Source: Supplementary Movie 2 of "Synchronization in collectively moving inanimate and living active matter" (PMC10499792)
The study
The authors culture human aortic endothelial cells on adhesive micropatterns (lines, discs, rings) surrounded by a non-adhesive coating, and film them live to study how the actin cytoskeleton inside cells relates to how they move, alone and in groups. They also study motorized balls, which are not in this movie.

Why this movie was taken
It belongs to the single-cell part of the work. A cell is placed on a line-like adhesive pattern (a 50 µm wide line is given for the matching figure), so that it can move in one dimension only. No drug treatment is mentioned for it. The cells express Lifeact-GFP, a reporter of polymerized actin, imaged by wide-field fluorescence. The image is shown in false colour, apparently from dark (low signal) through purple and orange to pale yellow (high signal). The scale bar is 50 µm, but its drawn length differs between the first and last frames, so the file probably joins clips at different magnifications, and the clock may restart. The printed clock, labelled mm:ss, reads 00:03 in the first frame and 06:43 in the last; the paper does not state the frame interval.

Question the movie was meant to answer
How is the actin signal distributed in a single cell confined to a line, does it change over time, and is there any relation to the cell's movement?

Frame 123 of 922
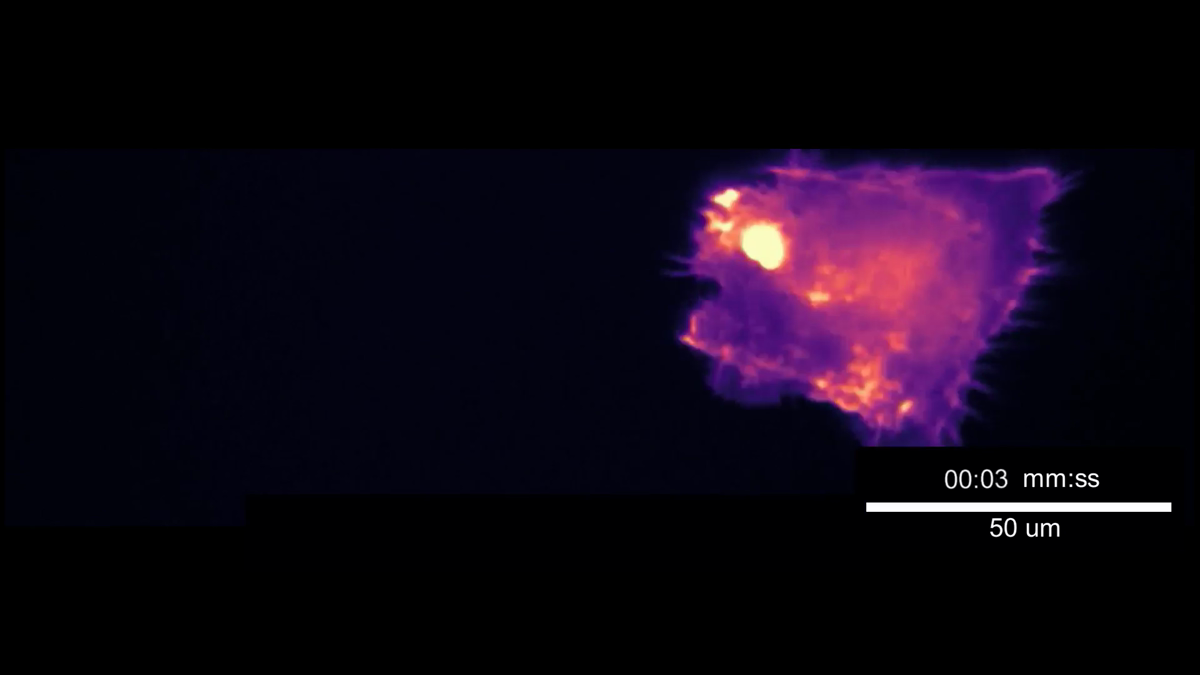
The system is a single human aortic endothelial cell on an adhesive stripe, where the non-adhesive coating leaves it only two directions to travel. Such cells usually crawl by polymerizing branched actin against the membrane at the front, gripping the substrate through integrin adhesions, and pulling up the rear with actomyosin contraction. To keep going one way, the cell must hold front and rear different. An opening card names the phenomenon as actin polymerization waves and labels this clip "low nucleation frequency", meaning that the authors judged new waves to start relatively rarely here. Lifeact-GFP reports where filamentous actin accumulates, so the movie can test whether such waves go along with movement.

Here the cell is well spread, roughly 60 µm along the line and nearly filling its width, with no neighbour in view to guide it. Its actin is already asymmetric: one end is broad and dim with many fine spikes, while the opposite, ragged end holds an intense compact body and smaller clusters. More actin patches lie along one flank, and a diffuse signal fills the middle. The broad end is probably a thin lamella with filopodia, though the spikes could be retraction fibres left by a withdrawing edge. The compact body may be a dense actin assembly, but wide-field imaging also brightens thick regions. One frame cannot show which end leads.

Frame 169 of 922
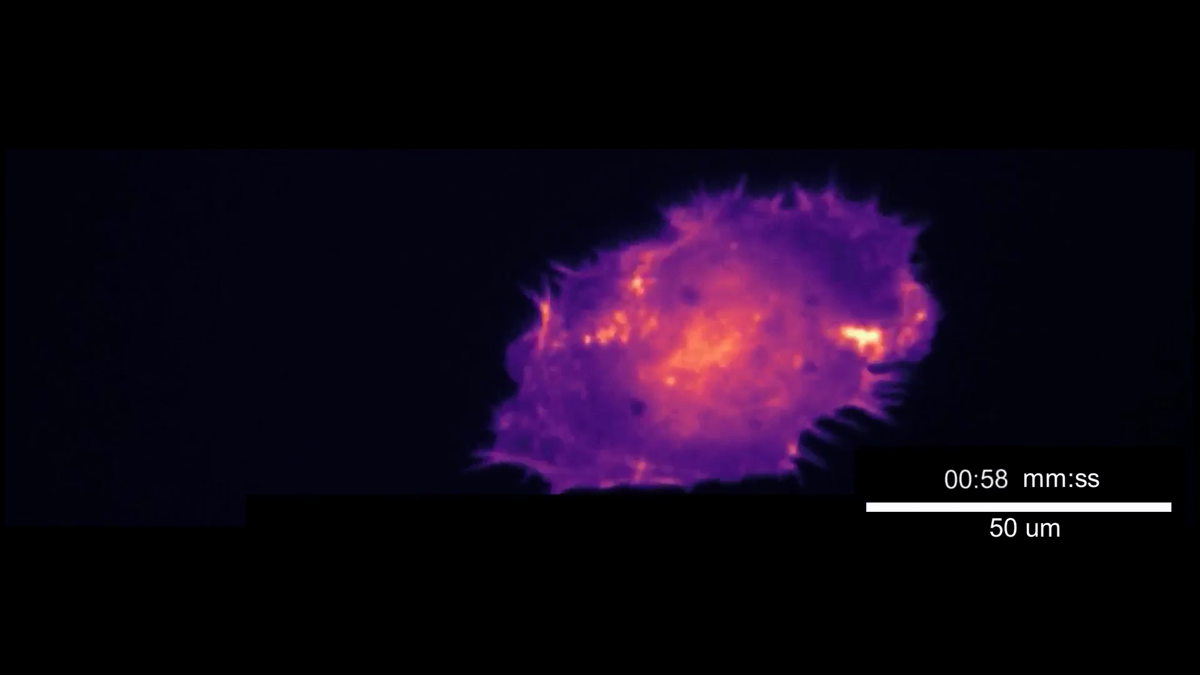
The cell fires one actin wave after another and begins to crawl toward the end that first held the compact body. It spreads with little net movement until about 00:30 on the clock, then both ends shift the same way, carrying it roughly 20 µm. That is far too fast for endothelial crawling if the clock shows minutes and seconds, so it probably reads hours and minutes.

The compact body shrinks and is gone by 00:10. Meanwhile a small patch in the spiky half lengthens by 00:07 into an arc from the cell centre to the edge, then sweeps across that half to the opposite flank by 00:12. It covers about 22 µm in 7 clock units, some 3 µm per unit, as expected of actin assembling at a moving front and disassembling behind. A second arc opens beside the centre at 00:27 and lies nearer the other flank by 00:30. Shorter-lived patches at flanks and both ends may be local bursts or parts of waves.

At 00:39 the rear is deeply notched between two prongs, probably adhesions resisting contraction. At the end of this stretch the rear holds the strongest cluster, with smaller patches toward the front. The spiky broad end, earlier read as a probable lamella, ended up trailing, so its spikes may be retraction fibres.

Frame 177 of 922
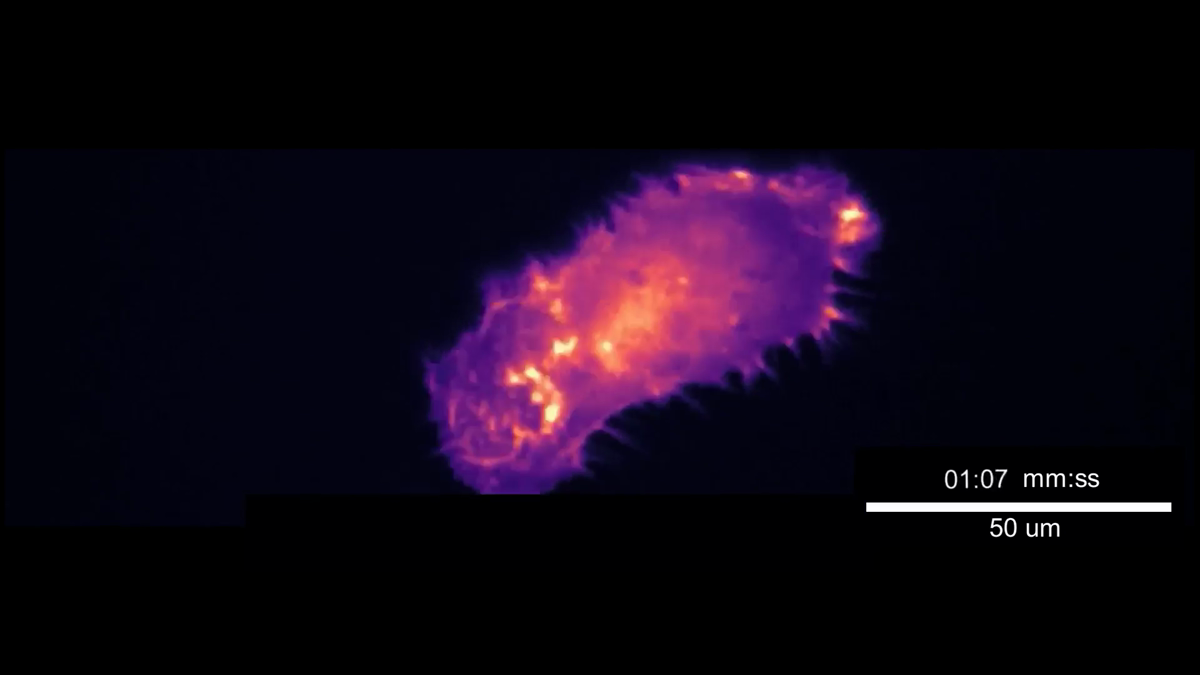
The cell forms an intense actin arc across its middle and steps forward as the arc disappears. A strong cluster at one side of the rear at 00:58 fades, and at 01:03 an arc roughly 25 µm long runs from the opposite flank into the cell centre. Its convex side faces the rear, which is the side an expanding wave normally advances toward. By 01:05 the arc has gone and a compact cluster sits at the rear corner on that side; by 01:07 this corner has pushed out several micrometres although the rest of the rear has withdrawn. This fits a wave travelling to the rear and driving a small protrusion there.

A broken curve of clusters also appears in the front end by 01:07. Nothing bright bridges the gap from the arc at 01:05, so it is more likely a separate assembly site than the same wave moving forward.

Both ends shift roughly 7-8 µm forward within about 2 clock units as the arc vanishes, and the cell narrows. Waves in other cells move at about 1-2 µm per minute (PMC3206032), so this pace again suggests an hours-and-minutes clock. One flank pulls inward and leaves thin tethers, supporting retraction fibres, probably drawn out by actomyosin contraction against residual adhesions.

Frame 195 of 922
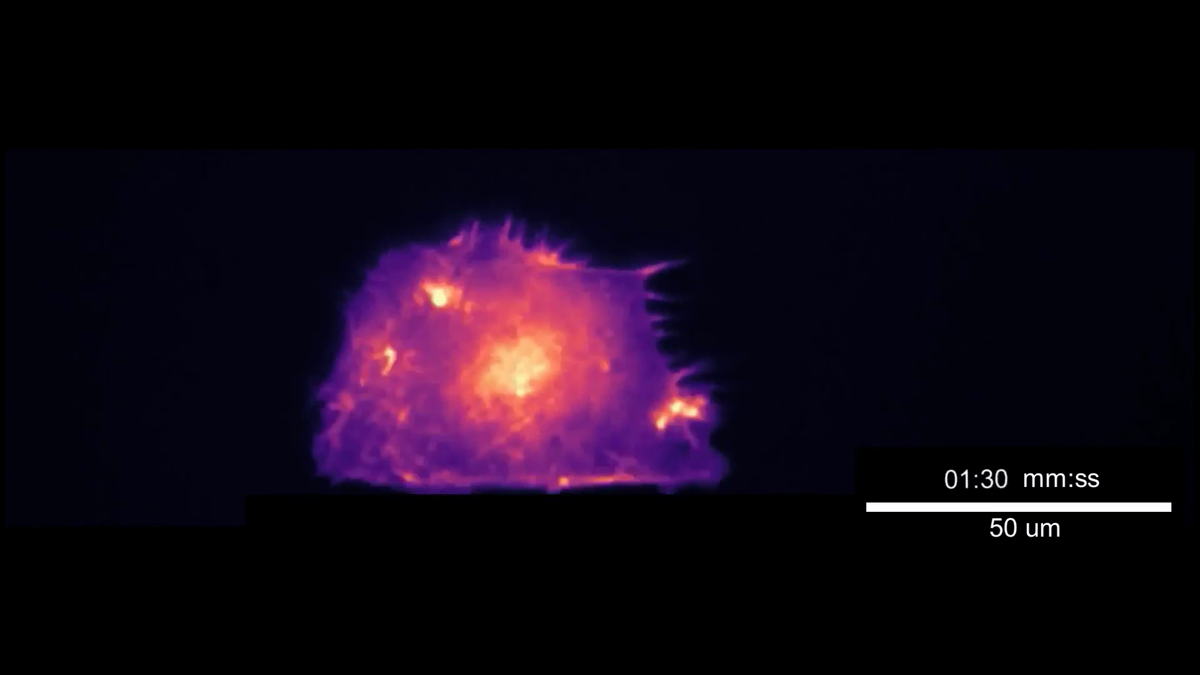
The cell changes from a slanted, elongated crawler into a broad one about 46 µm across, nearly filling the stripe, and continues the same way. Its front advances about 17 µm, while the tail tapers by 01:12 and is then drawn in, leaving thin tethers.

A new actin wave accompanies the reshaping. It appears at the indented flank at 01:12 and lies across the cell behind its centre as a band at 01:15. By 01:18 the band is gone, a bright protrusion bulges from the opposite flank, and a dim one extends at the rear. The wave probably drove protrusion where it reached the membrane, filling out the indented side. It moves across the stripe and rearward while the cell travels forward, so waves need not run toward the leading end.

The straight actin line along one flank is probably a contractile bundle at the adhesive border. The bright centre after 01:22 may reflect actin assembly or cell thickness. By 01:30, clusters reappear near front and rear, so activity continues at both ends.

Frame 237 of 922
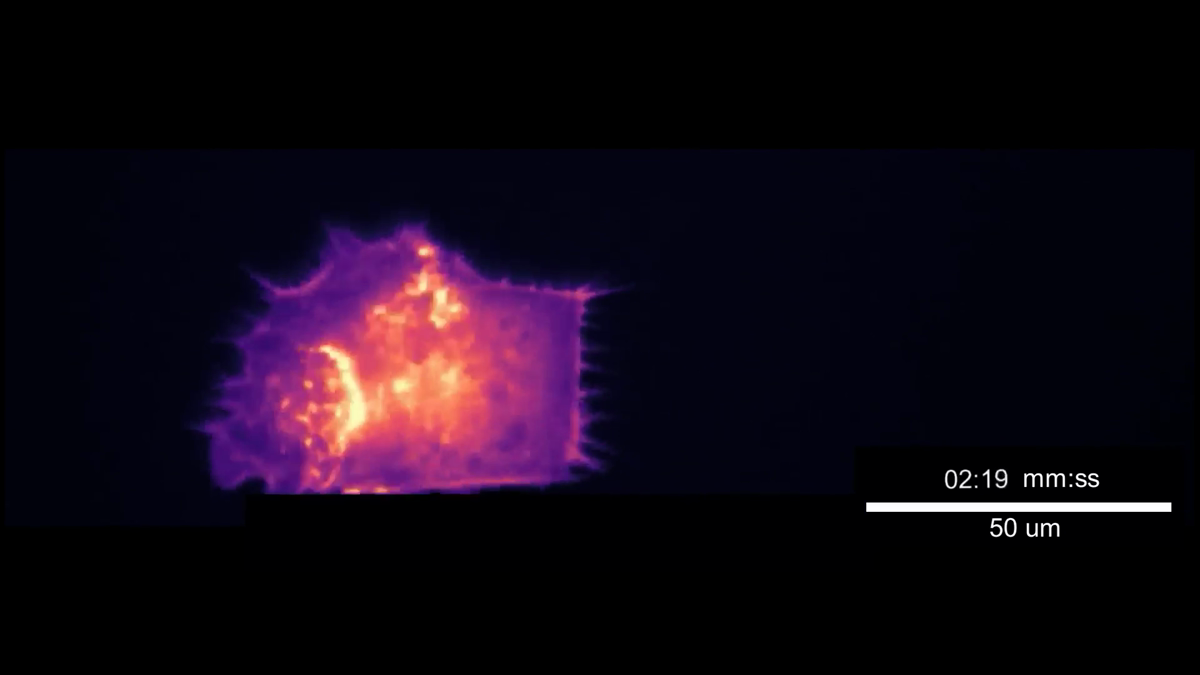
The cell hesitates, briefly reverses and then resumes its old direction. From 01:34 an intense patch lies along one flank; by 01:38 an arc stands across the rear half, and by 01:43 it lines the rear edge. The rear rounds out by about 6 µm as the wave arrives, while the former front withdraws 11-16 µm, leaving a smooth, actin-lined edge with fine tethers. Both ends then extend, stretching the cell to about 85 µm by 02:03, like two competing fronts. By 02:12 the rear has snapped back more than 20 µm, probably as adhesions gave way to contraction, and the front gains about 15 µm by 02:19. Rear clusters at 02:03 had moved onto a flank as a long actin line by 02:05, so the rear was already poor in actin when it collapsed.

A different structure forms at the front: a small arc at 01:55 becomes a ring enclosing discrete actin dots by 02:03 and an arc about 20 µm long by 02:17. It drifts only about 13 µm in 24 clock units, far slower than the other waves, while the front spreads past it. It may be a slow wave, or an adhesion-linked cluster such as a podosome rosette, which aortic endothelial cells can form (PMC6382826).

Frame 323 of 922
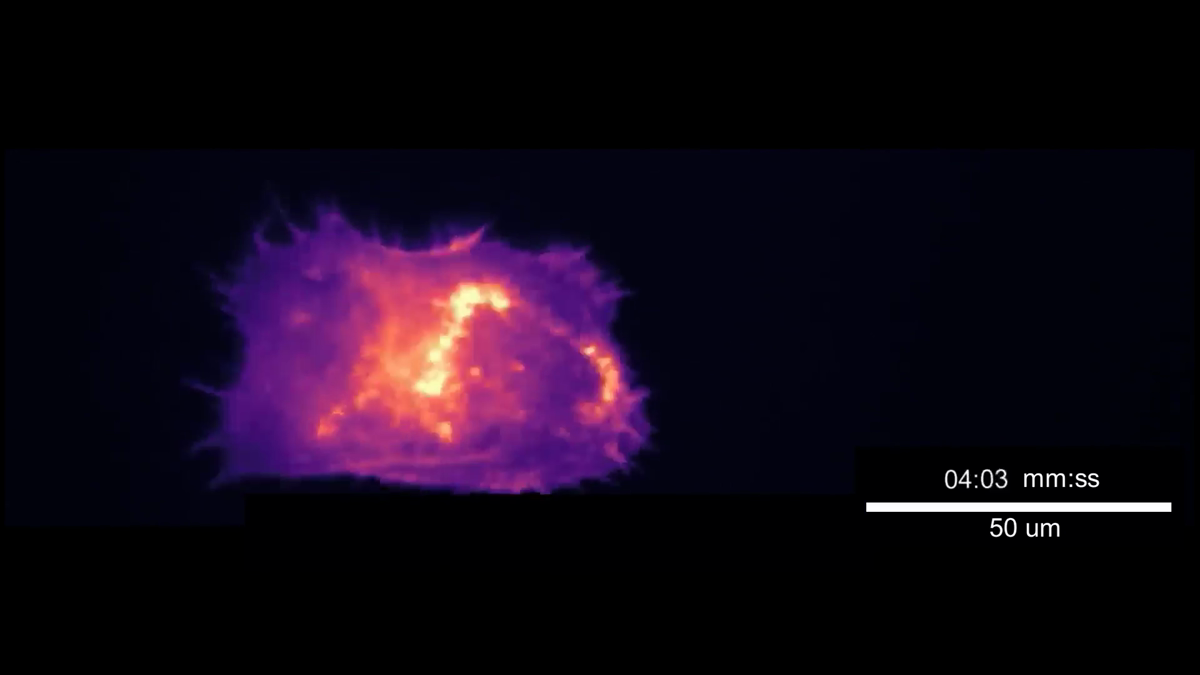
The cell stops migrating and switches direction repeatedly, ending within about 5 µm of where it started. A wave leaves one flank at 02:21 and lines the rear edge by 02:29; that end protrudes about 10 µm while the original front withdraws a similar distance by 02:36. The original front then regains some 18 µm, with clusters scattered through it at 02:54.

It collapses abruptly soon after. At 03:05 an arc spreads through the opposite half, and by 03:10 the original front has withdrawn about 23 µm, most of it within some 2 clock units. The withdrawn edge is straight and tethered, probably under actomyosin tension, and actin gathers at the end that held. The centre brightens as the cell shortens while its total Lifeact signal stays the same, so material is being piled up there and not newly polymerized.

Both ends then spread again, leaving the cell about 75 µm long at 03:46. Arcs seen at the original front and opposite flank at 03:27 have faded by then, and new ones lie in the centre and near the opposite end at 04:03. Waves reaching either end in turn probably keep one end from staying dominant.

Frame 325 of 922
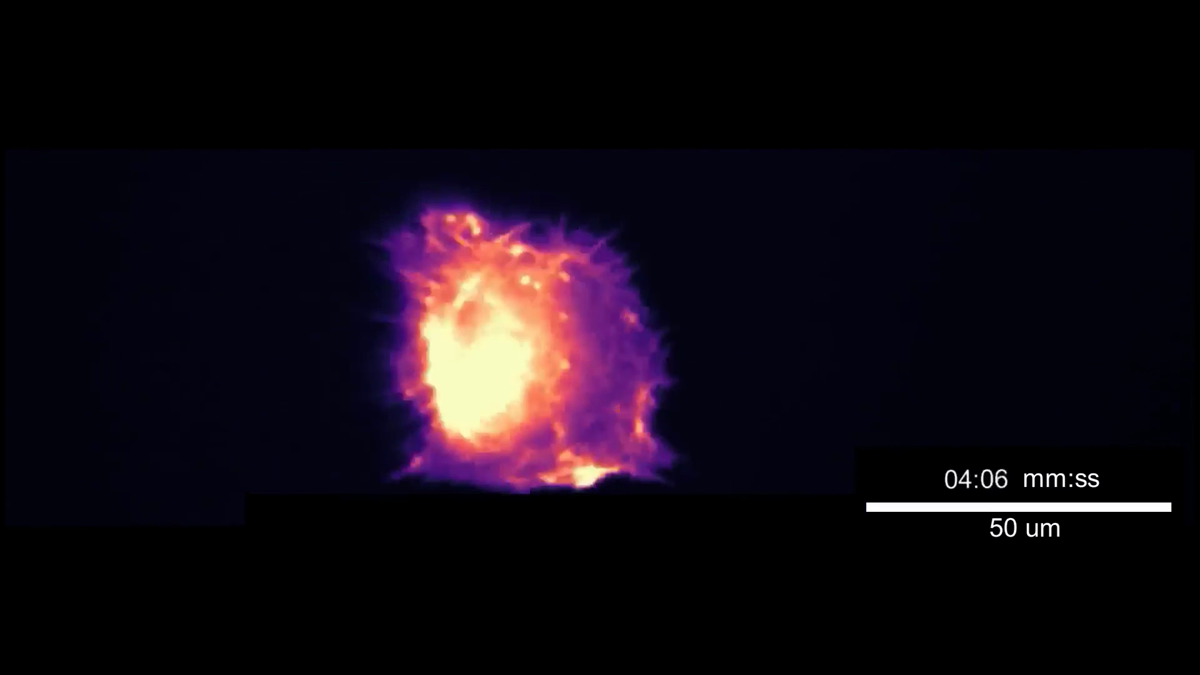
The cell abruptly collapses its original front and piles its body up behind the end that stays attached. The original front withdraws about 28 µm while the opposite end gains only about 4 µm, shortening the cell from roughly 71 to 46 µm. This takes about 3 clock units. Even if the clock reads hours and minutes, that is too abrupt for ordinary crawling, and it fits adhesions failing under stored actomyosin tension. The clock advances normally across it, so nothing indicates a gap in the recording.

Before the collapse, the withdrawing end had little bright actin, while an arc lined the end that held. The collapse therefore fits local assembly helping an end hold its ground, though one event cannot prove it. The central arc is now lost in an intense body about 17 by 23 µm, next to the withdrawn edge. The cell's total Lifeact signal changes by less than 3% while its spread area falls by almost a third, so thickening as the cell gathers up explains most of the brightness. A thin sheet with scattered clusters persists at the holding end, so the cell has not fully rounded up.

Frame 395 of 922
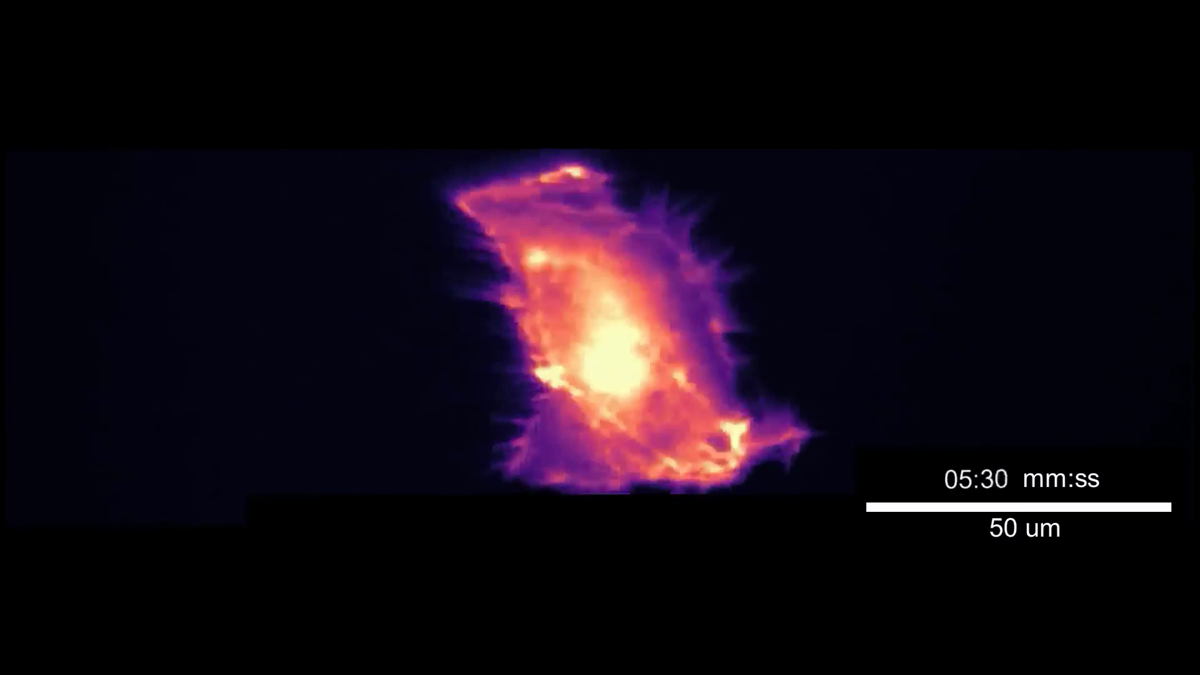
The cell respreads and then abruptly collapses its original front once more, leaving it about 17 µm further toward the holding end. Both ends extend first, taking it from about 46 to 86 µm long by 05:15. Between 05:24 and 05:29 the original front withdraws about 26 µm, and by 05:30 some 34 µm in all, leaving many parallel tethers along a straight edge. The opposite end gains about 7 µm with a narrow protrusion. Stored tension probably broke adhesions at one end again.

The central brightness fades almost completely when the cell is flattest and returns when it shortens, so cell thickness explains much of it. Other actin is clearly a travelling wave: an arc near the opposite end at 04:26 crosses by one flank, stands as a thick band near the original front at 04:34 and breaks into clusters there by 04:36. Intense patches line an indentation near the opposite end at 04:48, which has filled out a few clock units later, supporting wave-driven protrusion.

At 05:15 both ends had bright actin, but the original front's arc had faded by 05:24, when a large new arc was spreading through the half that held. As in the previous collapse, the end that gave way was the one that had just become poor in actin.

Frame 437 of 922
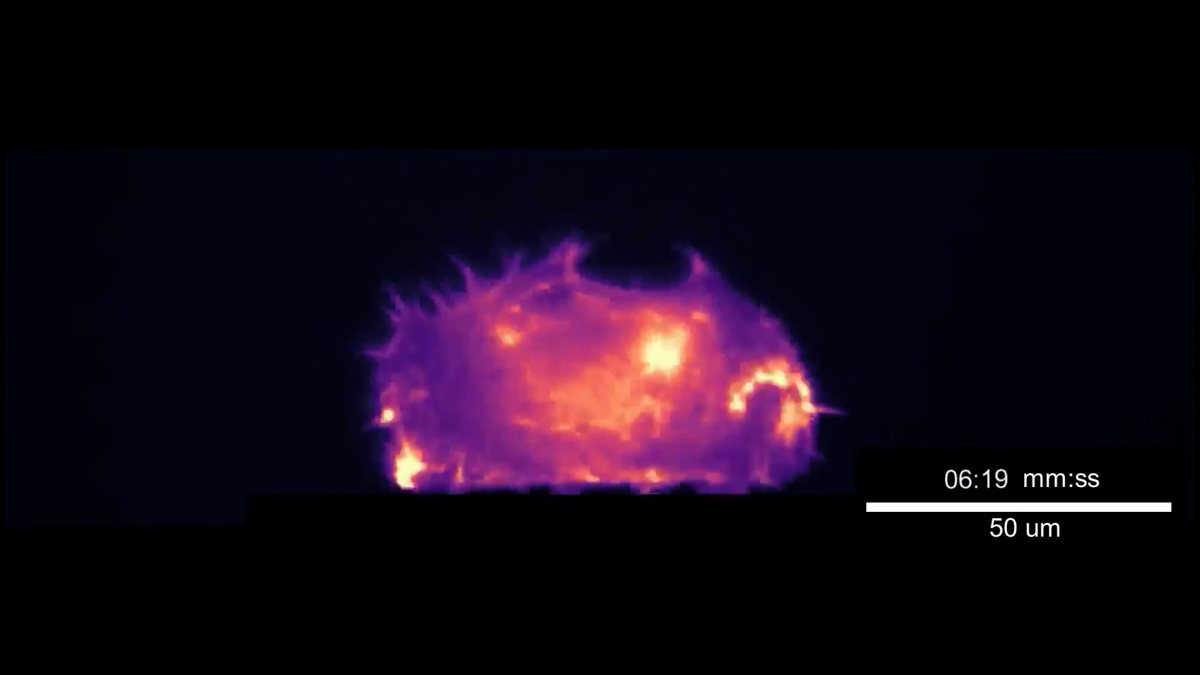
The cell reorients instead of migrating: it swings from a shape slanted across the stripe to one stretched along it, while its middle barely shifts. The original front respreads by about 12–20 µm, and the opposite end probes outward and then draws back. One flank peels about 15 µm off its border, leaving tethers and, by 06:19, a concave edge between two prongs, probably actomyosin tension pulling between surviving adhesions. The other flank stays at its border. My first note's "only two directions" was too strict, since this stripe leaves room for sideways movement.

Local actin again precedes protrusion. An arc rims an indentation at the original front at 05:36 and has gone by 05:46, as that corner advances and the indentation starts to fill. An intense patch at the opposite end at 06:03 is followed by a pointed tip, which retracts by 06:19, so assembly does not guarantee a lasting advance. The centre dims at 06:03 as the cell spreads, but a distinct arch about 19 µm wide appears there at 06:10, probably a new wave rather than thickness.

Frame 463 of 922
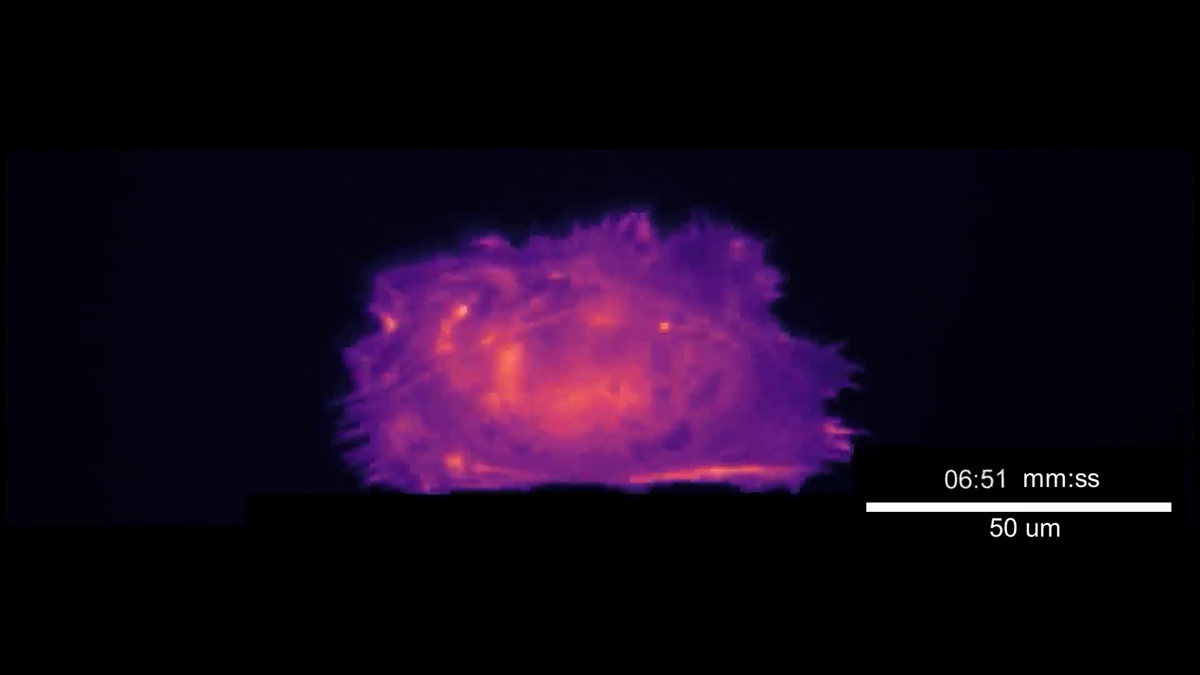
The cell wins back its peeled flank and sends an actin wave into one end, yet stays put. An intense patch lines a step in the flank at 06:24. By 06:30 a patch sits farther along this edge, with a thin, irregular band of actin reaching from it into the cell. This band lies about 17 µm nearer that end at 06:34, and clusters are at its tip by 06:39. The flank the band passes swells outward, and the tip then rounds, fitting branched actin pushing membrane as the wave reaches it. This wave can be followed, and its pace, some 4 µm per clock unit, again favours an hours-and-minutes clock.

The cell stretches from about 71 to 98 µm by 06:39, then shortens to 84 µm while refilling the stripe's width. Clusters also appear at the opposite end and on the flank, so protrusions there probably balance the wave's push. By 06:51 most strong patches have faded, perhaps between waves, while the straight, probably contractile bundle along the attached border persists.

